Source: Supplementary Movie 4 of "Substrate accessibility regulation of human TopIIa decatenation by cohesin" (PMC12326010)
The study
The authors use a four-trap optical tweezers microscope with confocal imaging to cross two single DNA molecules into a braid, and test how purified human TOP2α, an enzyme that cuts DNA and passes another DNA through the cut, acts on it. No cells are filmed.

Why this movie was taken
It belongs to the tests with human cohesin, a ring-shaped complex that holds sister chromatids together. Two lambda DNAs are each held between a pair of beads (four large round objects) and braided once. The text describes successive incubations: 2 nM cohesin-ATTO647N with 4 nM NIPBL, 1 mM ATP and 0.1 nM YOYO; then TOP2α-AF555 (2 nM); then 1% SDS, a detergent used to disrupt protein-mediated links. Title cards announce steps. ATTO647N reports cohesin, AF555 reports TOP2α and YOYO stains DNA; the display colour of each is not stated. Labels mark TOP2A and cohesin. Frame timing and scale are not given.

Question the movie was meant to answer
Where are cohesin and TOP2α on the braid, and what is the arrangement of the two DNAs after each incubation?

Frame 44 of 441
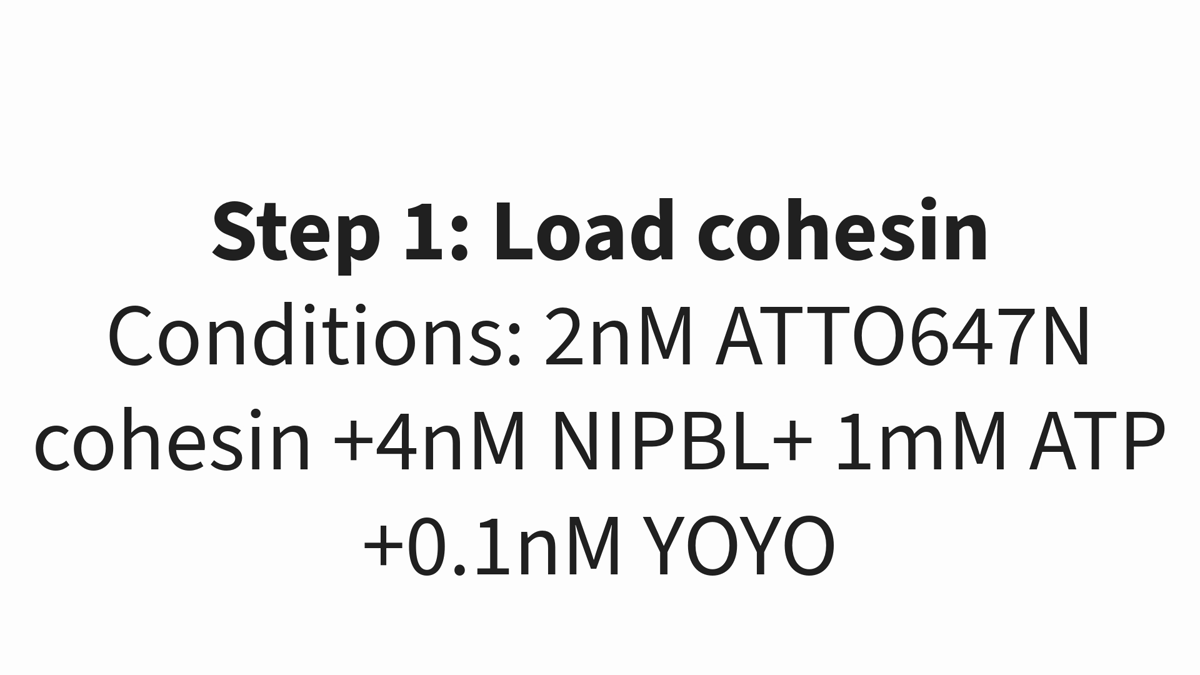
The system is two lambda DNA molecules, each about 48 kb and held between two trapped beads, wrapped once around each other so that they meet at a braid. Because the beads hold the ends, neither duplex can slip free unless a bead lets go, a DNA breaks, the traps unwind the braid, or an enzyme passes one duplex through the other. TOP2α does this in cells: it cuts both strands of one DNA, passes a second duplex through the gap and reseals the cut, using ATP, and so can remove links between sister chromatids or create them. Cohesin, an SMC ring, holds sisters together; NIPBL stimulates its ATPase and helps it load onto DNA. The experiment asks whether cohesin at a crossing affects what TOP2α does there. SDS should then separate the possibilities, since a link held by protein should give way while a true DNA entanglement should survive.

For now the system's state is unseen. The card announces only cohesin loading, with ATTO647N-cohesin, NIPBL, ATP and sparse YOYO to reveal the DNA, and lists no TOP2α. Any cohesin binding in this step should therefore leave the DNA linkage itself unchanged, but neither binding nor braid is visible yet.

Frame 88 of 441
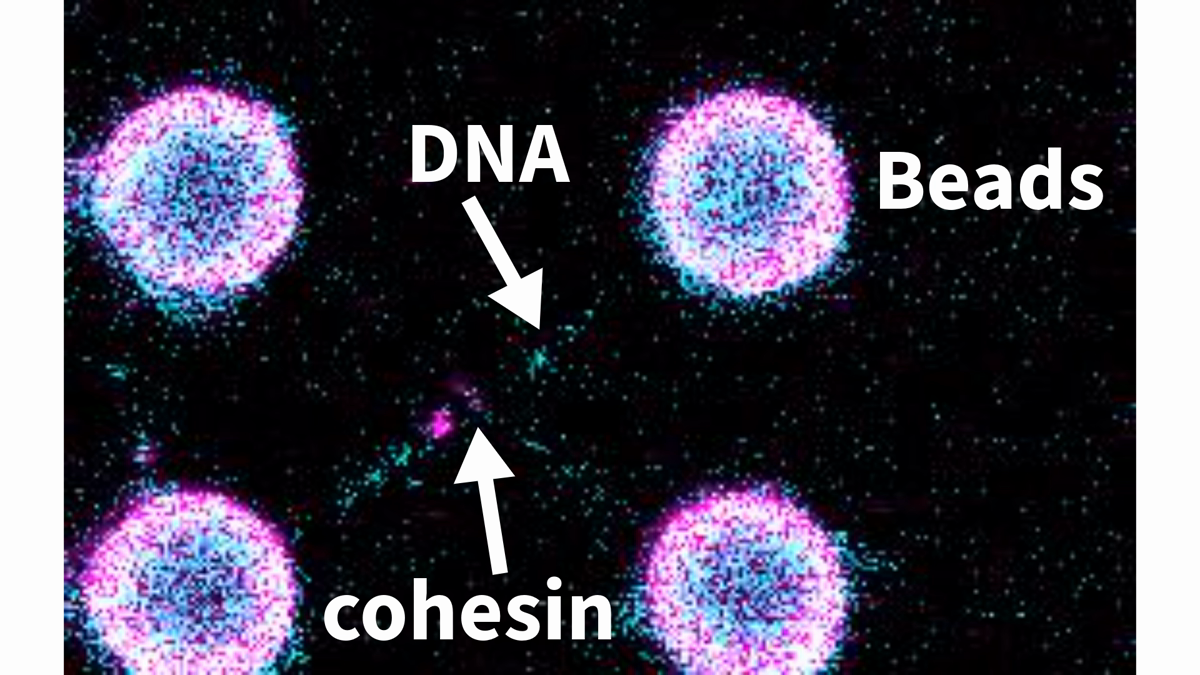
Cohesin is now on the DNA and sits close to where the two lambda molecules meet. One bright ATTO647N focus lies on a DNA arm just beside the crossing, with a weaker one nearer the centre. Sparse YOYO shows only broken stretches of DNA, but these run diagonally inward from the beads, as expected if the duplexes still converge at a braid. The rest of the arms carry little clear cohesin, so the few complexes seen are near the junction.

The crossing may favour retention, because cohesin can contact two duplexes there or be stopped by the braid while sliding or extruding along one. Chance loading nearby is also possible with so few foci. Overlap at optical resolution cannot show whether cohesin encircles one DNA, grips both or is just parked beside the wrap. Strong signal on the beads probably reflects nonspecific binding or bead fluorescence, so it is no measure of loading.

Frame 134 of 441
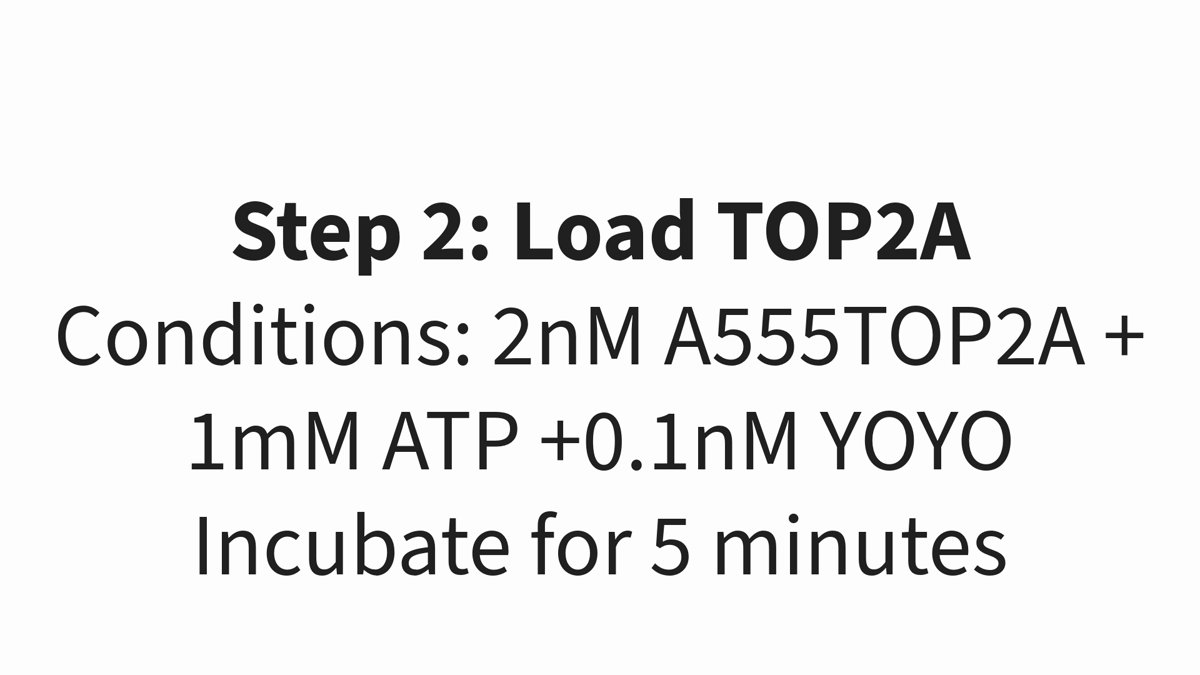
Cohesin stays bound at and around the crossing before TOP2α is introduced. In a second scan the strongest ATTO647N focus is still on the same DNA arm, about a fifth of a bead diameter from the meeting point, and a weaker one holds its place where the arms converge. A third, also weak, now lies apart on a different arm, on the same side of the crossing and about as far out as the bright one, so cohesin is not confined to one arm. The bright focus shifted only slightly and the third perhaps further outward, which fits DNA fluctuation, sliding or a newly bound complex; two scans cannot show directed extrusion. The broken YOYO-stained arms still converge, so the duplexes have not visibly separated, and persistence makes a brief chance encounter less likely for the bright focus.

The system is now about to meet 2 nM TOP2α with ATP for five minutes. This mix lists no cohesin or NIPBL, so cohesin seen later would probably be what stayed on the DNA, with little loader-stimulated activity. ATP allows repeated strand passage. For a single full wrap, one passage in the right direction could free the DNAs, whereas opposite passages would add links. TOP2α binding and its outcome are not yet visible.

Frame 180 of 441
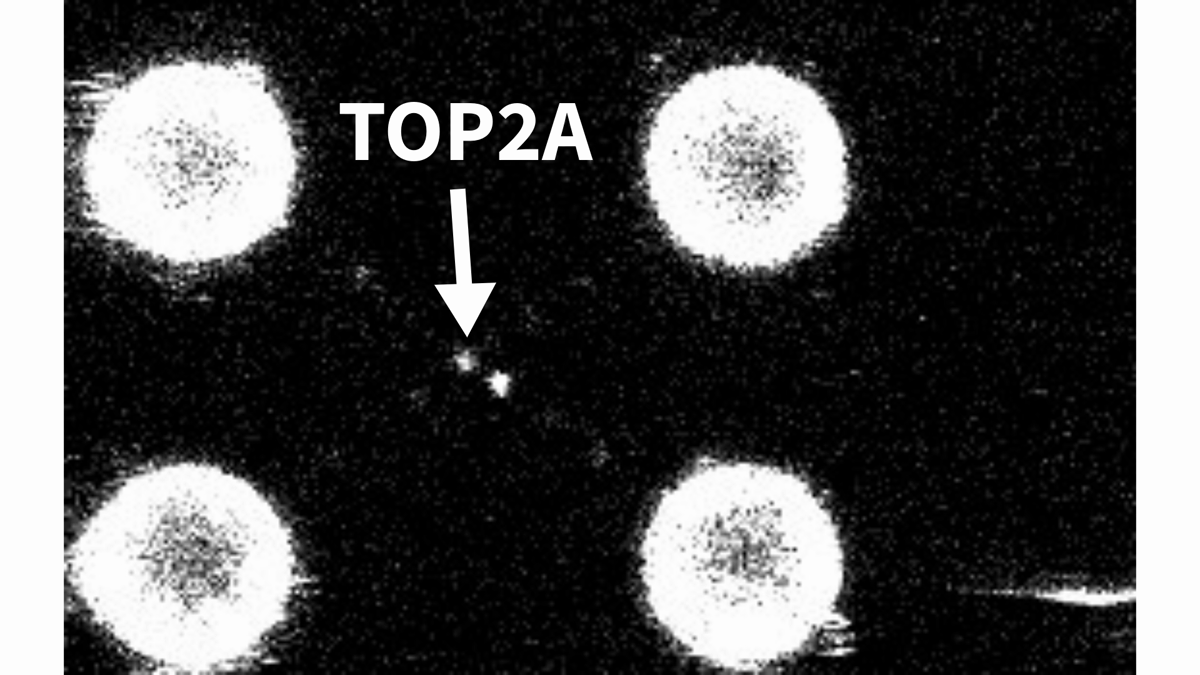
TOP2α is now bound where the two lambda DNAs meet, placing the strand-passing enzyme near the cohesin already loaded there. The labelled TOP2α focus sits almost exactly at the centre between the four beads, where the braid should be, and a brighter focus lies just along one arm. If this view shows only AF555, the brighter one is TOP2α too; if the channels are combined it could be the retained cohesin, so I would not claim contact between the proteins.

TOP2α may prefer this site because it can grip one duplex and capture the second. In other work, type II topoisomerases favour DNA crossings; cohesin may also recruit it or hold the duplexes close. Chance binding cannot be excluded with so few foci. The few dim spots along the diagonals fit DNA still converging, but the arms are hardly visible. Binding alone does not show cutting or passage, so the wrap may be intact, removed or increased.

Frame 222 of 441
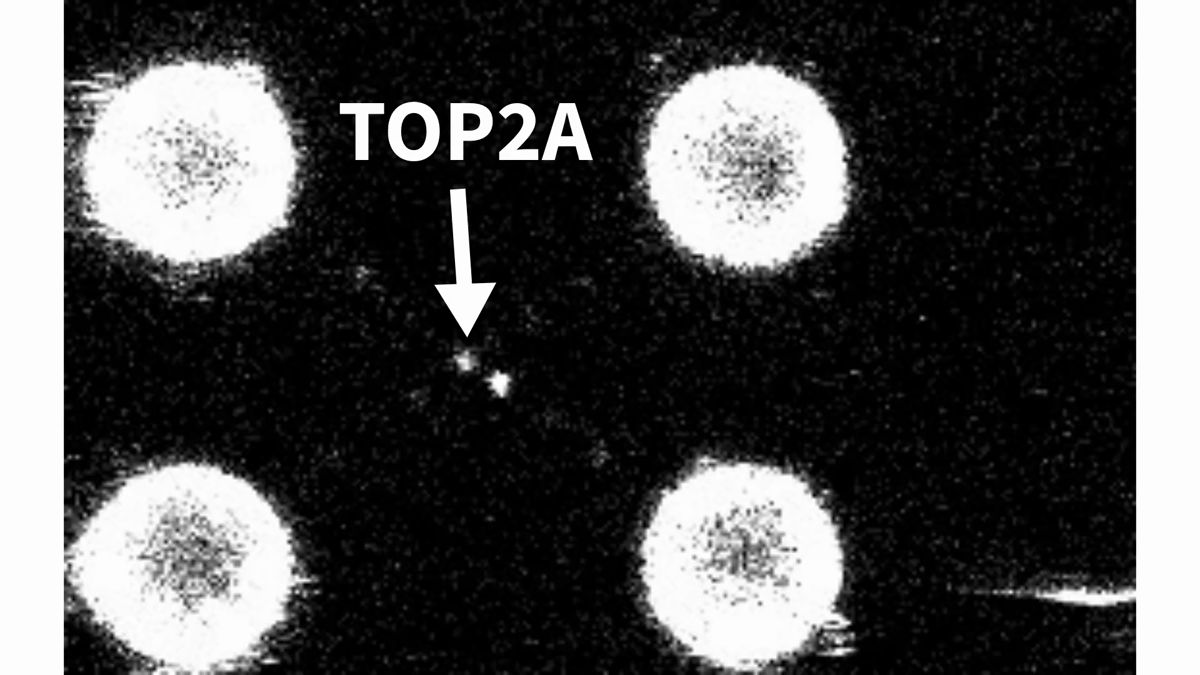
No new behaviour of TOP2α or the DNA can be read from this interval. The TOP2α focus at the crossing, its brighter neighbour and even the background speckle are identical, so this is almost certainly one scan held on screen. Two duplexes and bound proteins in solution would show at least some thermal jitter. The unchanged positions therefore do not show that TOP2α stays stably bound, that it has stalled, or that the wrap has survived.

What stands is a single snapshot of TOP2α at the junction. Strand passage would be hard to see here anyway: in other work, type II enzymes complete a cycle in about a second or less, and the cut and captured duplexes lie far below optical resolution. The DNA linkage will have to be judged from how the arms run after the TOP2α incubation, and then from whether any remaining junction resists SDS.

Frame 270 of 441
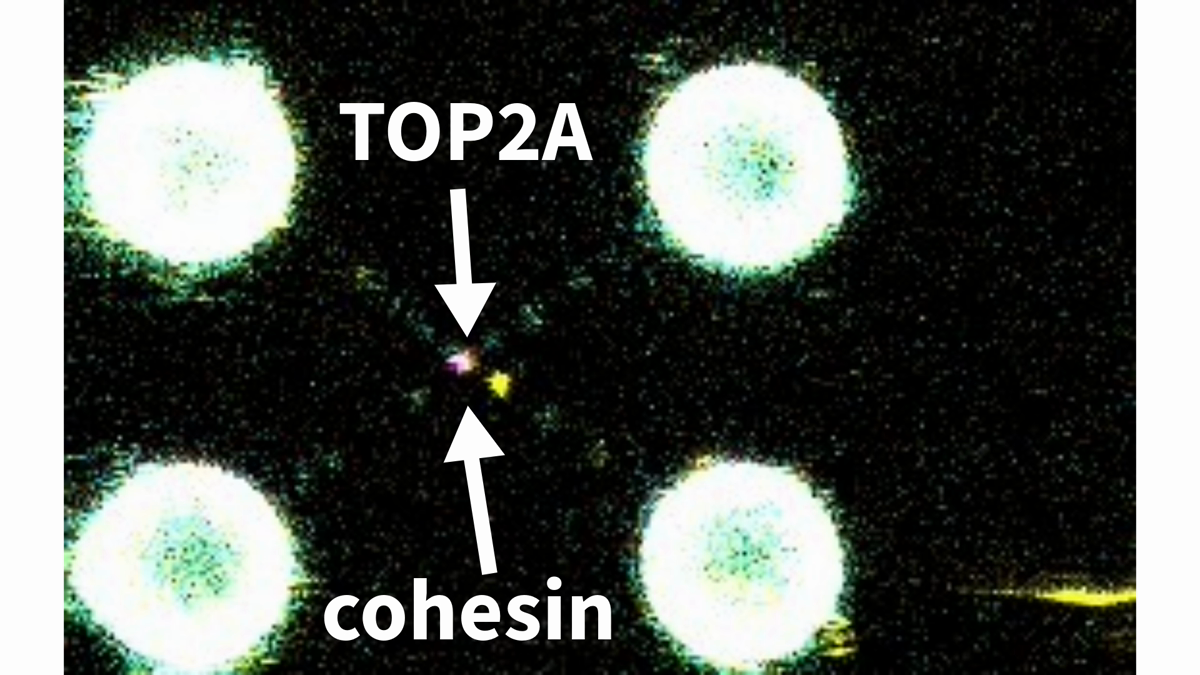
Cohesin and TOP2α now share the DNA junction. ATTO647N-cohesin forms a single strong focus where the arms meet, and the combined view places it over the TOP2α focus already seen there. The brighter neighbour along one arm has no clear ATTO647N counterpart, so it is probably TOP2α alone, which settles my earlier doubt that it might be retained cohesin. These appear to be channels of one scan, so the proteins did not visibly move in this interval.

Before TOP2α, the main cohesin focus lay beside the crossing. It may since have slid to the braid, or the crossing may have shifted along the DNA while weaker complexes dissociated or bleached. Overlap at this resolution still spans hundreds of base pairs or more, so it does not prove contact.

Faint YOYO patches on the arms still point to the shared focus, so the duplexes remain joined. A surviving wrap, added links or a cohesin bridge could each do this; SDS should help distinguish them.

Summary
TOP2α cuts one duplex and passes another through the gap, so on two bead-held lambda DNAs wrapped once it could remove the wrap or add links. Cohesin, loaded with NIPBL and ATP, may hold the duplexes together. Only frame numbers are available as times, and each view is a held scan. The frame 44 card announces cohesin loading. In two scans (frames 88–117 and 118–133) the main ATTO647N-cohesin focus sat on one arm beside the crossing; weaker cohesin lay at the crossing and, in the second, on another arm. After TOP2α for five minutes, frame 180 shows AF555-TOP2α at the crossing and a brighter focus on a neighbouring arm; frame 222 is the same scan. From frame 226 cohesin is seen as one strong focus at the crossing, and the overlay from frame 270 places it over TOP2α with all arms converging. The card at frame 316 announces 1% SDS. Frames 360–405 then show the YOYO-stained arms still meeting in an X, with neither protein focused there, although the right-hand beads are further from the left-hand ones. The closing card reads "DNA was not resolved". Cutting and strand passage were never visible.

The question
Cohesin lies beside and at the crossing after loading; after TOP2α both proteins overlap at the crossing, and a second strong TOP2α focus lies on an arm without clear cohesin. The DNAs stay joined after every incubation. After TOP2α alone that could reflect a wrap or a protein bridge. After SDS it is best explained by a remaining DNA entanglement: in the companion cohesin-only movie, uncrossed DNAs held in the same X become parallel after 1% SDS. In the companion movie of TOP2α without cohesin, two examples with stained DNA go from X to parallel within about half a minute of TOP2α reaching the DNA. This trial therefore supports cohesin preventing net unlinking. It is one molecule pair, TOP2α activity was not tested in it, and the number of turns cannot be counted, so the original wrap and links remade or added by TOP2α look alike.

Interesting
First, how cohesin preserves the link is open. It could block TOP2α, or hold the duplexes so close that removed links are remade. In yeast, cohesin is needed to keep sister DNAs intertwined (PMC3240746), and proximity, more than direct inhibition of Top2, was proposed to explain it (PMC5065527). Tethering the DNAs without cohesin, or following the number of turns during TOP2α action, would test this.

Second, the main cohesin focus was on an arm before TOP2α but at the crossing afterward. Cohesin may have slid to the junction, or arm-bound complexes may have been lost or bleached. Sliding of cohesin bridges under applied force is known in yeast (PMC6881171). My confidence in movement here is low; continuous tracking, with a mock incubation lacking TOP2α, would test it.

Third, the brightest TOP2α focus is not at the crossing. It may contain several enzymes or sit on a small DNA loop or self-crossing. I am fairly sure of the position but not the cause. Weaker spots are spread over all four arms, often where YOYO is bright, so they may partly be stain leaking into that channel. Counting bleaching steps and imaging without YOYO would help.

